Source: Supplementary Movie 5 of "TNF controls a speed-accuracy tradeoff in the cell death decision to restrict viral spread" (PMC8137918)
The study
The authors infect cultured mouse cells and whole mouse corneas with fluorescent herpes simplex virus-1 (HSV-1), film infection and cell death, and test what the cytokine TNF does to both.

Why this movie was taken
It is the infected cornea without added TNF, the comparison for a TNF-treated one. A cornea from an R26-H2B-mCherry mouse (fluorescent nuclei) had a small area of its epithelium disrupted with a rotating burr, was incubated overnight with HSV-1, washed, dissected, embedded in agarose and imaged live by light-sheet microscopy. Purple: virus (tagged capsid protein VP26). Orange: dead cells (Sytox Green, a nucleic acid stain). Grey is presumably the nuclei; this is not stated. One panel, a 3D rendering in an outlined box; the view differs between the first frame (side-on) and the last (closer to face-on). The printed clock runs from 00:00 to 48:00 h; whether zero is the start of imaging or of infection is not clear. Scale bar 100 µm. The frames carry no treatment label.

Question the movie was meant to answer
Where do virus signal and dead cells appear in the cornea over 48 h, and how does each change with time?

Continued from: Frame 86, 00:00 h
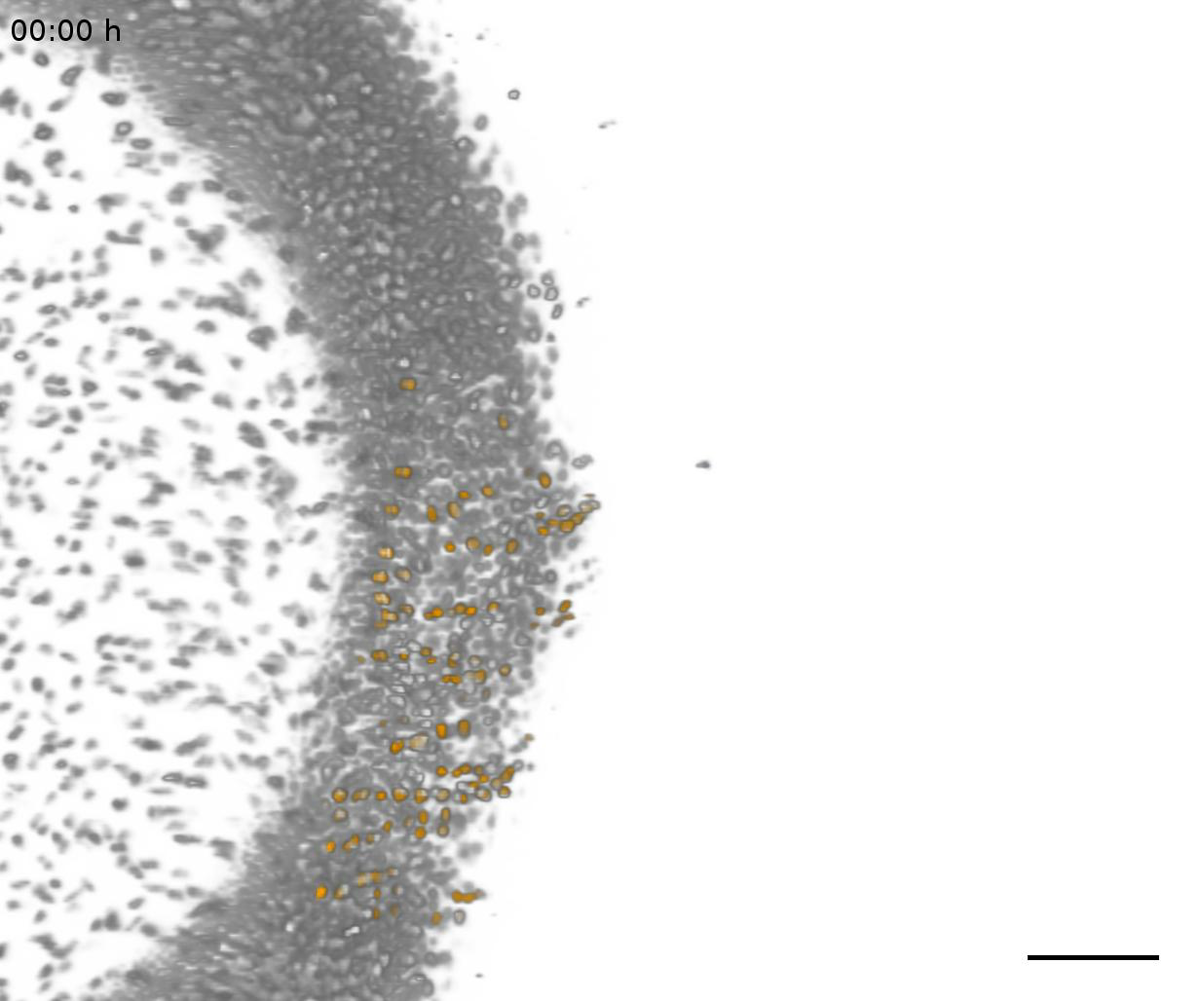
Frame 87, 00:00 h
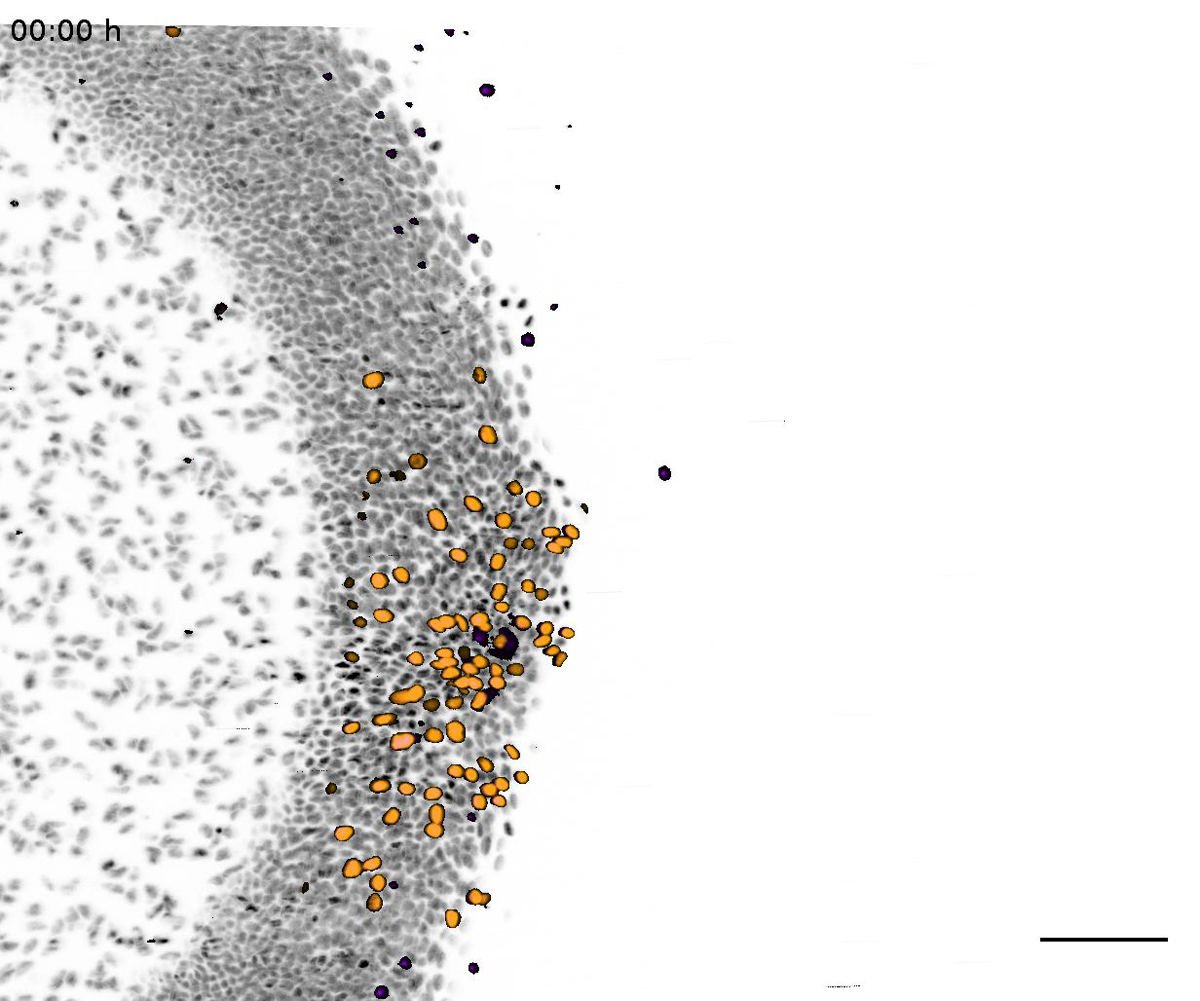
The cornea is still at 00:00 h, but the display has switched to a sharper, section-like view that shows what the rendering hid. A small VP26-positive cluster, about 30 µm across, lies in the outer part of the injury, next to and partly around Sytox-positive cells. This corrects my earlier notes that saw no VP26 focus there. It could be a few cells already making capsids after the overnight incubation, or virus and debris trapped among dead cells; growth would distinguish these. The isolated VP26 spots along the surface and outside the tissue remain probably debris or aggregates.

The dead cells no longer form neat rows, so burr tracks are unlikely. The surviving epithelium is also more continuous than the "loosened" cells I described. Away from the injury, small crowded nuclei give way outward to larger, spaced ones, as expected from basal to superficial squamous cells. Within the injury many Sytox-negative nuclei are denser, perhaps from stress. The stroma has virtually no Sytox-positive cells.

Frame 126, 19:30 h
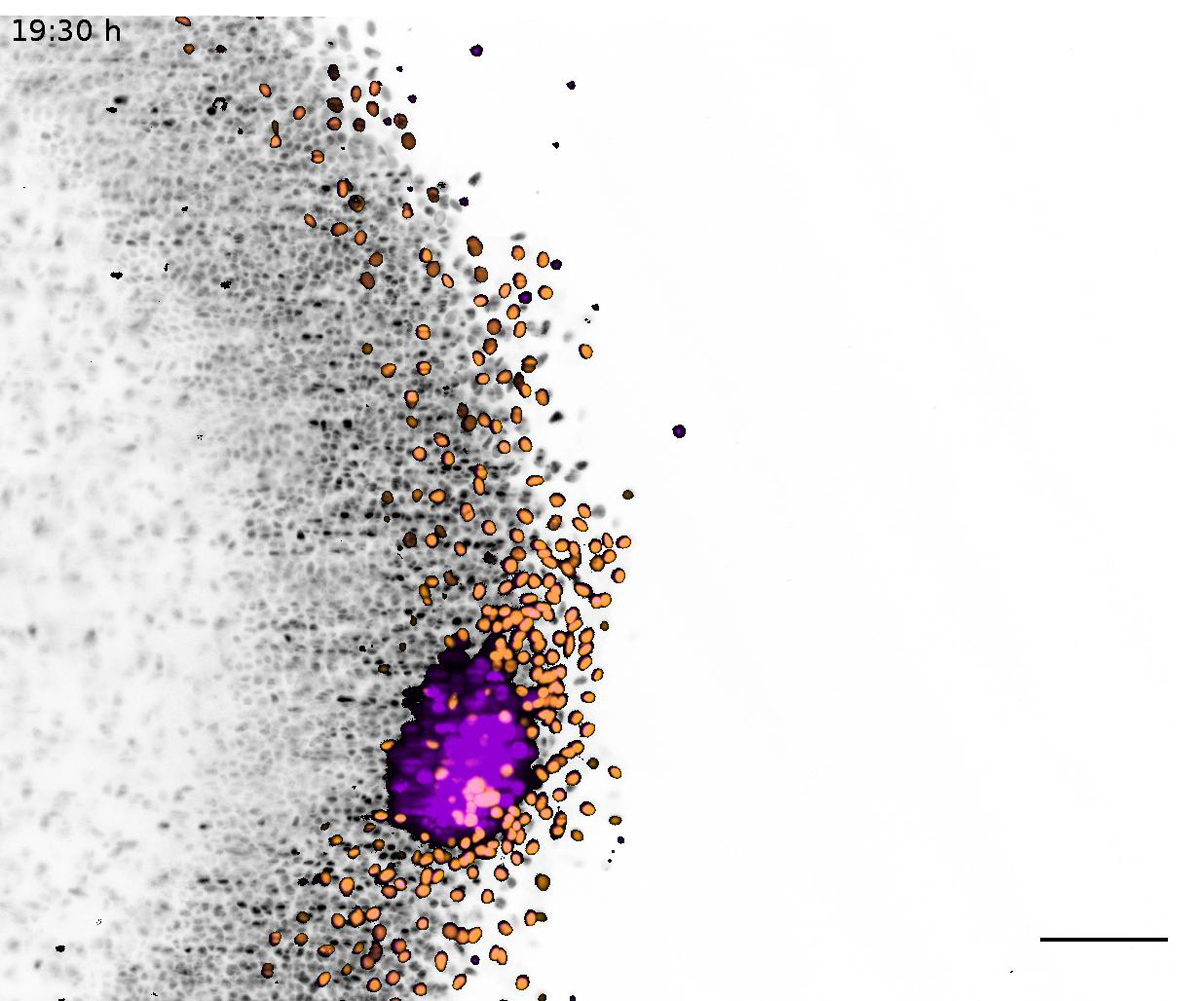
HSV-1 is spreading outward from one established focus, so the early VP26 cluster was active infection rather than trapped debris. It was about 30 µm across, brightened by 6:30 and now spans about 120 by 160 µm. In this section it stays a single continuous patch advancing inward and along the epithelium, with no satellite foci, which favours local passage between neighbours, known for HSV-1 at cell junctions, over wide release. Its front marks capsid production, so unseen earlier infection may extend further.

Cell death around the injury runs ahead of this spread. Sytox-positive cells in the section rise from about 60 to 160 in the first 6 h, while the focus is still small, and on the flank well away from it from 3 to about 40 by 20 h, without strong VP26. Delayed death from the burr, explant stress, signals from infected cells or early infection could explain them; a shift of the section through the layers may add to the first jump.

Within the focus the order is different. A few dead cells overlapped the young cluster at 2-5 h, but at 8-10 h the core is strongly VP26-positive and almost free of Sytox, and overlap builds only from about 12-13 h. Infected cells therefore probably make capsids for hours before their membranes fail, giving the virus time to spread. The stroma has no focus; its fading nuclei may reflect drift or blur, not loss.

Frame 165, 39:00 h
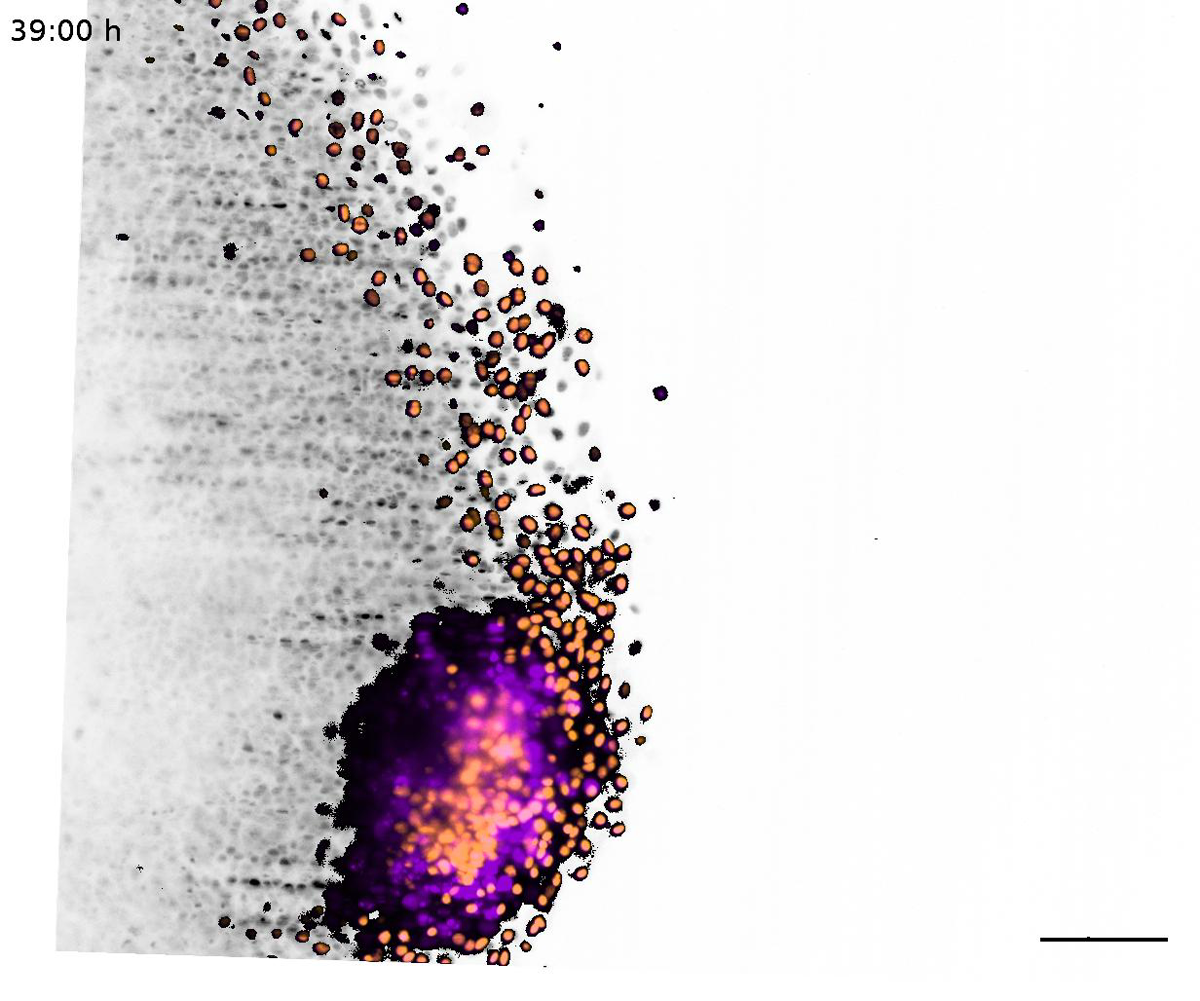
HSV-1 keeps advancing as one continuous focus while cells die behind its front. The VP26 area has grown from about 120 by 160 µm to at least 230 by 280 µm, now reaching the edge of the displayed section. It advances unevenly: about 70 µm along the epithelium at one end, against roughly 35 µm at the other end and inward, toward the basal side. Single VP26-positive cells bulge from or sit just beyond the margin, further supporting neighbour-to-neighbour spread.

Sytox-positive cells fill much of the core by 26 h and change little in extent after about 30 h, while the inner margin stays VP26-positive but almost Sytox-free. Death thus trails capsid production and has not contained the focus. The brightest VP26 covers most area at about 30 h and then shrinks by roughly a third, even though the outline still grows. Early producers have probably stopped making capsid protein or lost it as they lysed, though an off-tissue VP26-channel body also dims somewhat, so bleaching may contribute. The dim margin may hold early producers or include blur, as may the weak VP26 around surface corpses, which cannot support replication.

Dead cells farther along the flank change little, from about 41 to 47, after their earlier rise. Death there therefore does not track the growing focus, which favours injury or explant stress over viral killing. The stroma still has no focus.

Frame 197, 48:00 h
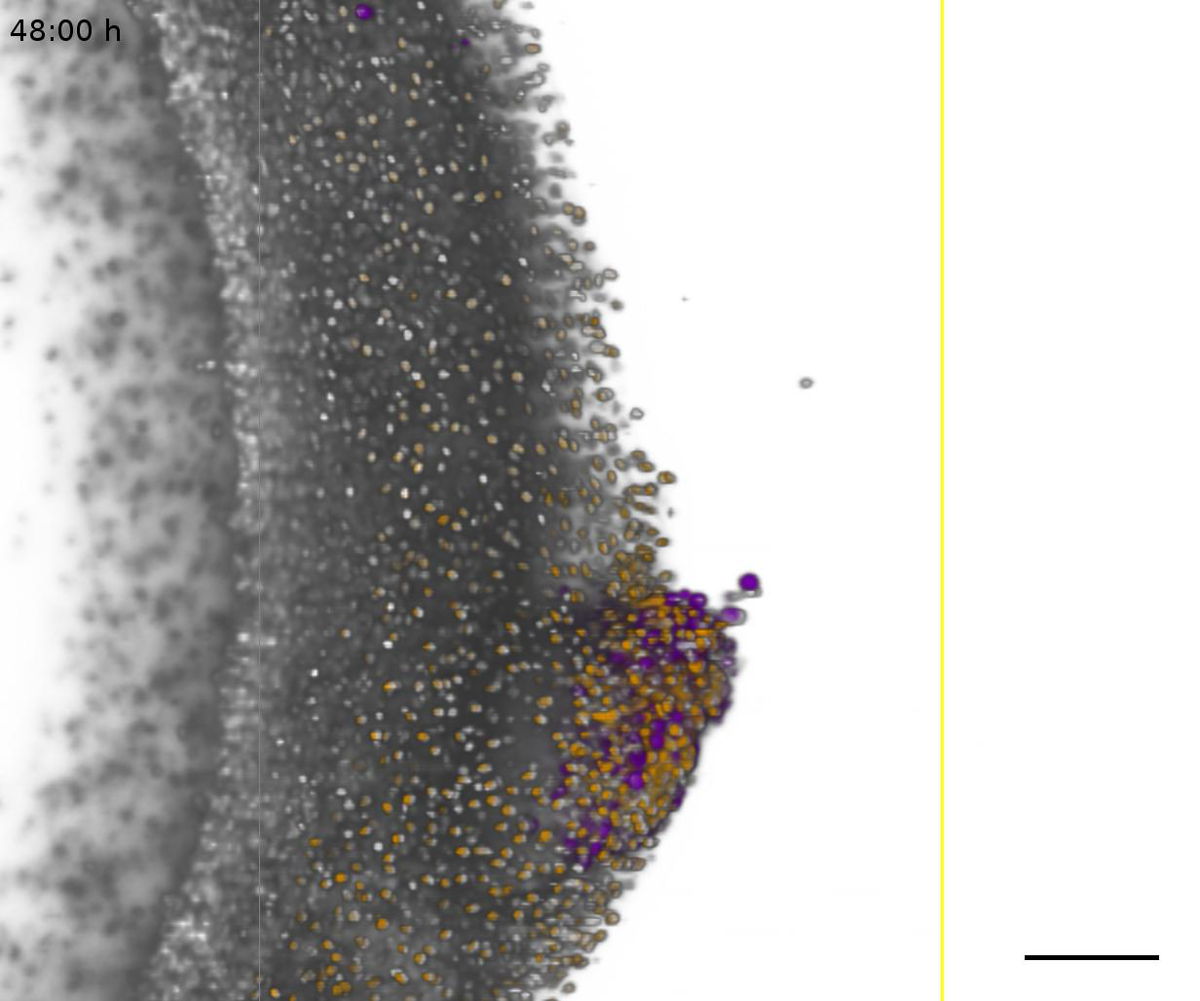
The infection is passing its peak: VP26 fades across the focus while dead cells fill its centre, yet the virus has not stopped spreading. Between 39:00 and 45:00 h the area of bright VP26 falls by more than four-fifths, and the loss reaches margin cells with little Sytox. An off-tissue body in the same channel keeps its brightness over these hours, so bleaching alone is an unlikely cause; loss of capsid protein from lysed cells, falling production or a change in focal depth could each contribute.

The dim outline still lengthens by nearly 20 µm along the epithelium at the measurable end, at least as fast as before, and reaches the section's edge at the other. Inward it moves only about 10 µm and turns ragged, with separate VP26-positive cells just beyond it. HSV-1 has probably exhausted susceptible cells in the core, leaving later-infected neighbours as the main producers, while basal-side cells may yield more slowly. At about 41 h a rounded, strongly VP26-positive cell or clump appears beside the focus's outer edge and stays there. By 48:00 h dead cells dominate the centre, with VP26 strongest in patches around them.

Back in rendering, the focus stands out from the corneal surface as a mound, with rounded VP26-positive cells at its edge and one just outside. This fits the rounding and loss of adhesion HSV-1 causes in other epithelia, and such cells could carry virus away. Sytox-positive cells scattered across the surrounding sheet mostly lack VP26, and the inner tissue shows neither signal.

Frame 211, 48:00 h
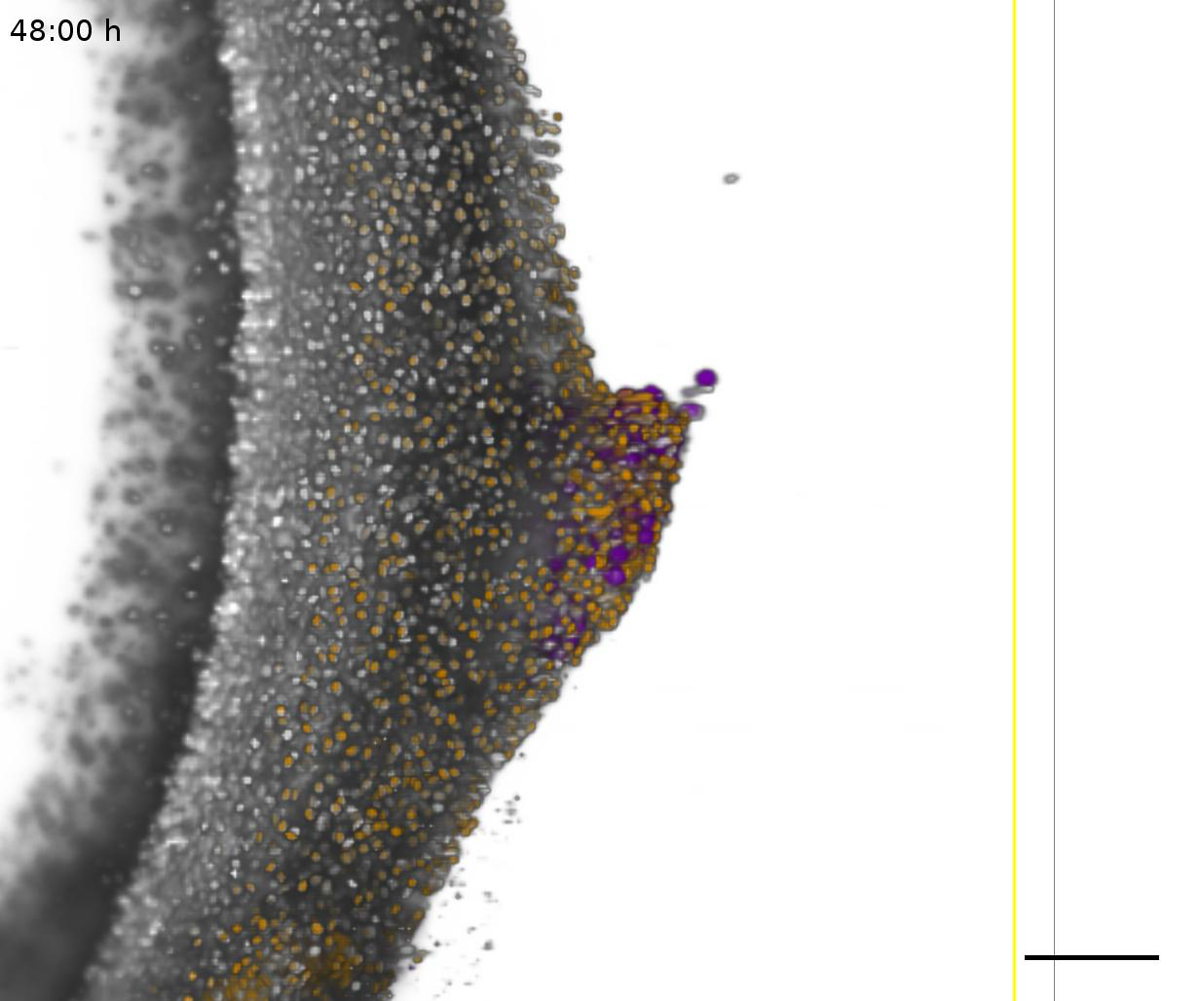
The cornea is still at 48:00 h, so turning the view shows the infection's shape, not further spread or death. In this profile the focus is a real projection, about 200 µm long, with a steep step on one side and a gentle slope on the other. Infected cells have probably rounded up and piled together while still loosely attached, although shedding of surface cells beside them could exaggerate the step. Strong VP26 stays in this mound and in the few rounded cells beside its steep edge.

Dead cells extend far beyond it, mostly toward the outer part of the epithelium, and the inner border of small, crowded nuclei, probably basal cells, is largely Sytox-negative. Superficial death without VP26 fits shedding, explant stress or injury, though infection halted before capsid production is possible. This wide scatter agrees with the rise in dead cells seen along the flank during the first 20 h, after which their number there hardly changed.

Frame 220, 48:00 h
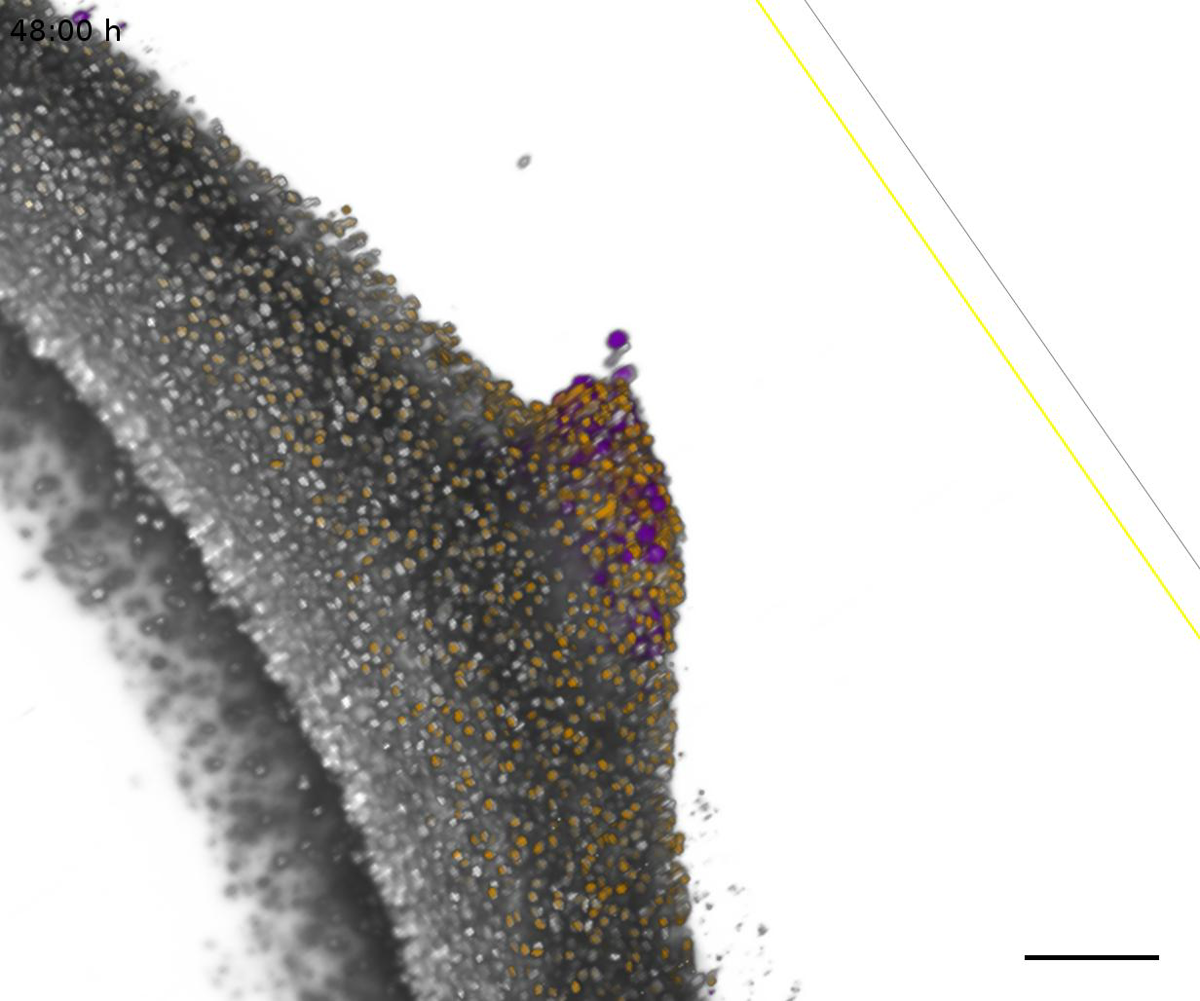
The cornea is still at 48:00 h and is only being turned within the viewing plane, so neither HSV-1 nor cell death has advanced; the VP26-positive mound and the rounded cells beside its steep edge keep the same arrangement.

The turn brings more of the neighbouring epithelium into view, and there a few small VP26 spots sit at the outer surface, more than 400 µm from the focus. They could be infected cells shed from the mound, a small separate infection, or the debris-like spots present from the start. They qualify my earlier statement that there were no satellite foci, which held only for the section followed then. The epithelium between them and the mound shows no strong VP26, so productive infection remains concentrated in one place.

Along this flank, individual surface cells project outward, many Sytox-positive but without strong VP26. That favours loosening and shedding of dying superficial cells, although optical elongation may exaggerate the projections.

